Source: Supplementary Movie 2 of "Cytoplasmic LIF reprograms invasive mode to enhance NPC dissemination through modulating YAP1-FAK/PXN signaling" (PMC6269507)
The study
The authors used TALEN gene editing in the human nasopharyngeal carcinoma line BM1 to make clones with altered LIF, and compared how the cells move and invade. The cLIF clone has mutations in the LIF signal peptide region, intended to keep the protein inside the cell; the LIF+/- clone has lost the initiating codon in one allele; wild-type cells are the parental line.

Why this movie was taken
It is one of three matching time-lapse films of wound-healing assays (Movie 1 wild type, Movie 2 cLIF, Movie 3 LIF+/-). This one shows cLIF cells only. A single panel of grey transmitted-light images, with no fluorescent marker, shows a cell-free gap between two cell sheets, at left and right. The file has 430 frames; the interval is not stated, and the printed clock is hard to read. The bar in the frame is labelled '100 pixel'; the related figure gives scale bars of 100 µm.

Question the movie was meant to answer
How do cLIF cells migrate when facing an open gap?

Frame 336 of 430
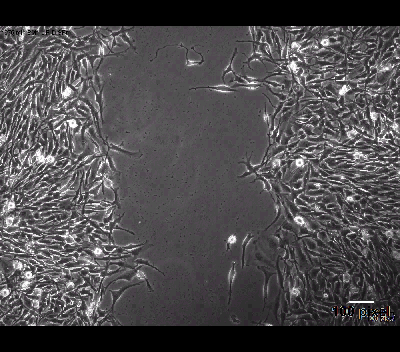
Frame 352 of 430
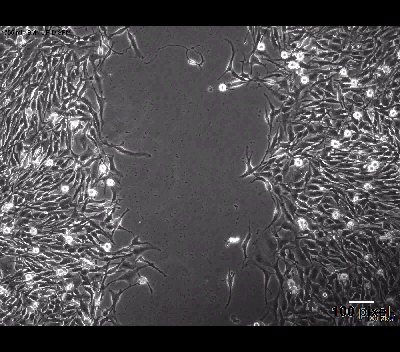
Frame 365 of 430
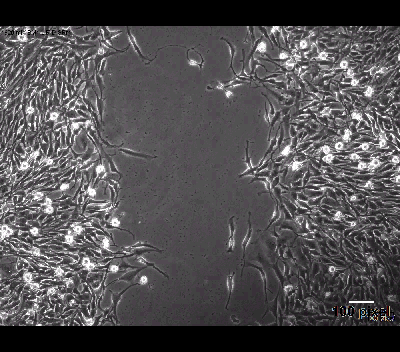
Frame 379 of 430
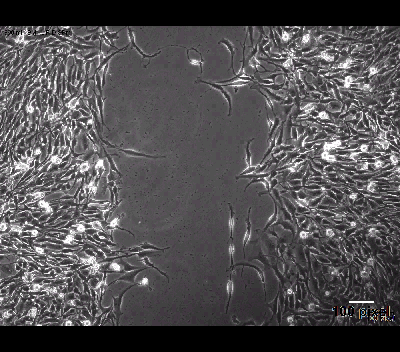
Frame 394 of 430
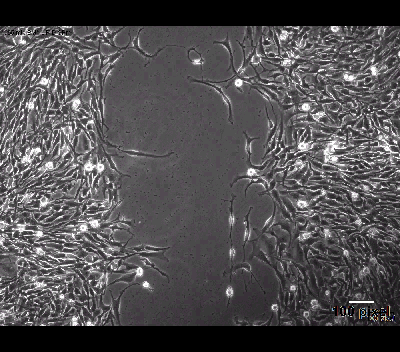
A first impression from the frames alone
A leader divides at the tip, and both daughters return to its former foothold. Seen: the leader rounds by about frame 340 and its forward process shrinks to a tiny fragment ahead of it (344-356). It splits at about 356-358, one daughter reaches back to the fragment by 365, and both daughters converge on that foothold by 379, ending farther into the gap. Known: in other cells, retraction fibres can preserve adhesion sites and guide spindle position and re-spreading. Inference: the fragment or its fibre may act as a spatial memory that lets leadership pass through mitosis and doubles the leading cells. A leader that keeps its role by dividing is not covered by the background.

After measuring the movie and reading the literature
Dividing leader cell's daughter re-grows along its old arm
When the front cell of one chain of cancer cells divided, it left a small fixed bead on its withdrawn arm and one daughter re-grew over that bead within minutes, as is already known for dividing cells that re-use old attachments, but only a few divisions could be counted and chance is not excluded.

What is missing comes first: nothing in this film tests cause. There is no adhesion label and no fibre was cut, and only one leader division can be followed from start to re-spreading.

In that case the front cell of the upper right chain carries a thin arm with its tip at x=189 (frame 336). It rounds at 339-340 and the arm withdraws to a small bead. The bead stays within 2 px of (209,88) from frame 344 to 360 while the round body sits 13 px behind. A drifting particle overlaps the tip at 340 but is a different object. The cell divides at 357-358, and at 362-365 one daughter lies across the bead, pointing as the mother did. The sister spreads down and right first, then also sends an arm to the front.

Several details need correction. The bead is about 20 px behind the old tip. The front soon passes beside it. At frame 379 the front is about 10 px short of the old tip, which it regains near 388-391. By 422-430 one daughter has left and one leads. Leadership passed to one daughter; it was not doubled.

Five of five gap-facing rounded cells with a visible arm left a bead or fragment. Of three clear divisions that re-spread, a daughter grew near the mother's direction in three by eye. Measurement is weaker. Against random angles, the three together give p=0.03 early and 0.014 late, but the target prompted the question. Without it, A and J give 0.14 and 0.047, and adding E, whose division is unclear, gives 0.49 and 0.34. In A and J the strongest early change was elsewhere. The direction effect is suggestive only. Wild-type and LIF+/- films could not be scored, so nothing links this to LIF.

The likeliest explanation is standard: retraction fibres hold the substrate through mitosis and daughters re-spread along them, which PMC7614879 states directly. Chain leaders passing the lead to one daughter are known in neural crest. Chance, or simply free space ahead, remains possible. What is left as new is the setting, one carcinoma chain leader. The source paper describes migration mode only; Fig. 3a shows the same margin earlier, with no division marked. I score it as a clear but ordinary example.

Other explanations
1. Chance: one end of two spreading daughters often points near the old arm. For: the test fails when E is included (p=0.16-0.49) and is marginal for A+J (0.14, 0.047), a check. Against: immediate overrun of the bead in the target. About 15%.
2. Free space: the chain lies behind, so a daughter is pushed forward whatever the bead does. For: the front passes above the bead. Against: A and J arms did not point straight into the gap. About 12% as sole cause, likely a contribution.
3. Substrate track or scratch groove. For: isolated cells line up vertically at x about 230, which includes A. Against: target arm is horizontal. About 3%.
4. Bead is debris. Debris does cross at 336-344, but the bead is fixed within 2 px and lies on the withdrawn arm. Negligible.
5. Leadership as an inherited cell identity: untestable without a marker.

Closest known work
PMC7614879 (opened), the nearest: retraction fibres give a memory of interphase shape, daughters re-spread along them to re-occupy the mother's footprint, and Ras-V12 severs them. Same: fibre remnant, re-spreading, severing. Differs: MCF10A, not the tip cell of a chain. Left as new: only the setting, one carcinoma chain leader.
PMC9214262 (opened): a trunk neural crest leader divides and the distal daughter keeps the lead, the sibling follows. Differs: in vivo, unequal division, no bead described in the passages read.
PMC7619237 (opened): protrusive leaders in vivo keep their shape in mitosis, while elongated cells in culture retract and round, as here.
PMC4910015, PMC9106588, PMC6597755 (abstracts only): retraction fibres, adhesion, spindle axis.
Mali 2010 (Biophys J), cited by PMC7614879, was searched and not found; not read.

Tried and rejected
Raw before/after profile correlation: target -0.15 and -0.28, A 0.70 and 0.70, J -0.37 and -0.35, E -0.08 and 0.11; dominated by neighbours, replaced by the subtracted test in a check, whose failures are reported. My first draft said the J profile missed the return; the late peak is at 90 deg against 75, so it partly finds it, while the early peak (165) does not. Automatic tip trace is noisy in single frames. WT and LIF+/- edge cells round in crowded edges without resolved arms: not testable, not negative. B and H: no clear division. C, a second leader: another arm already held the front and the film ends. F: overlapped by another cell. Checks failed on a missing module.

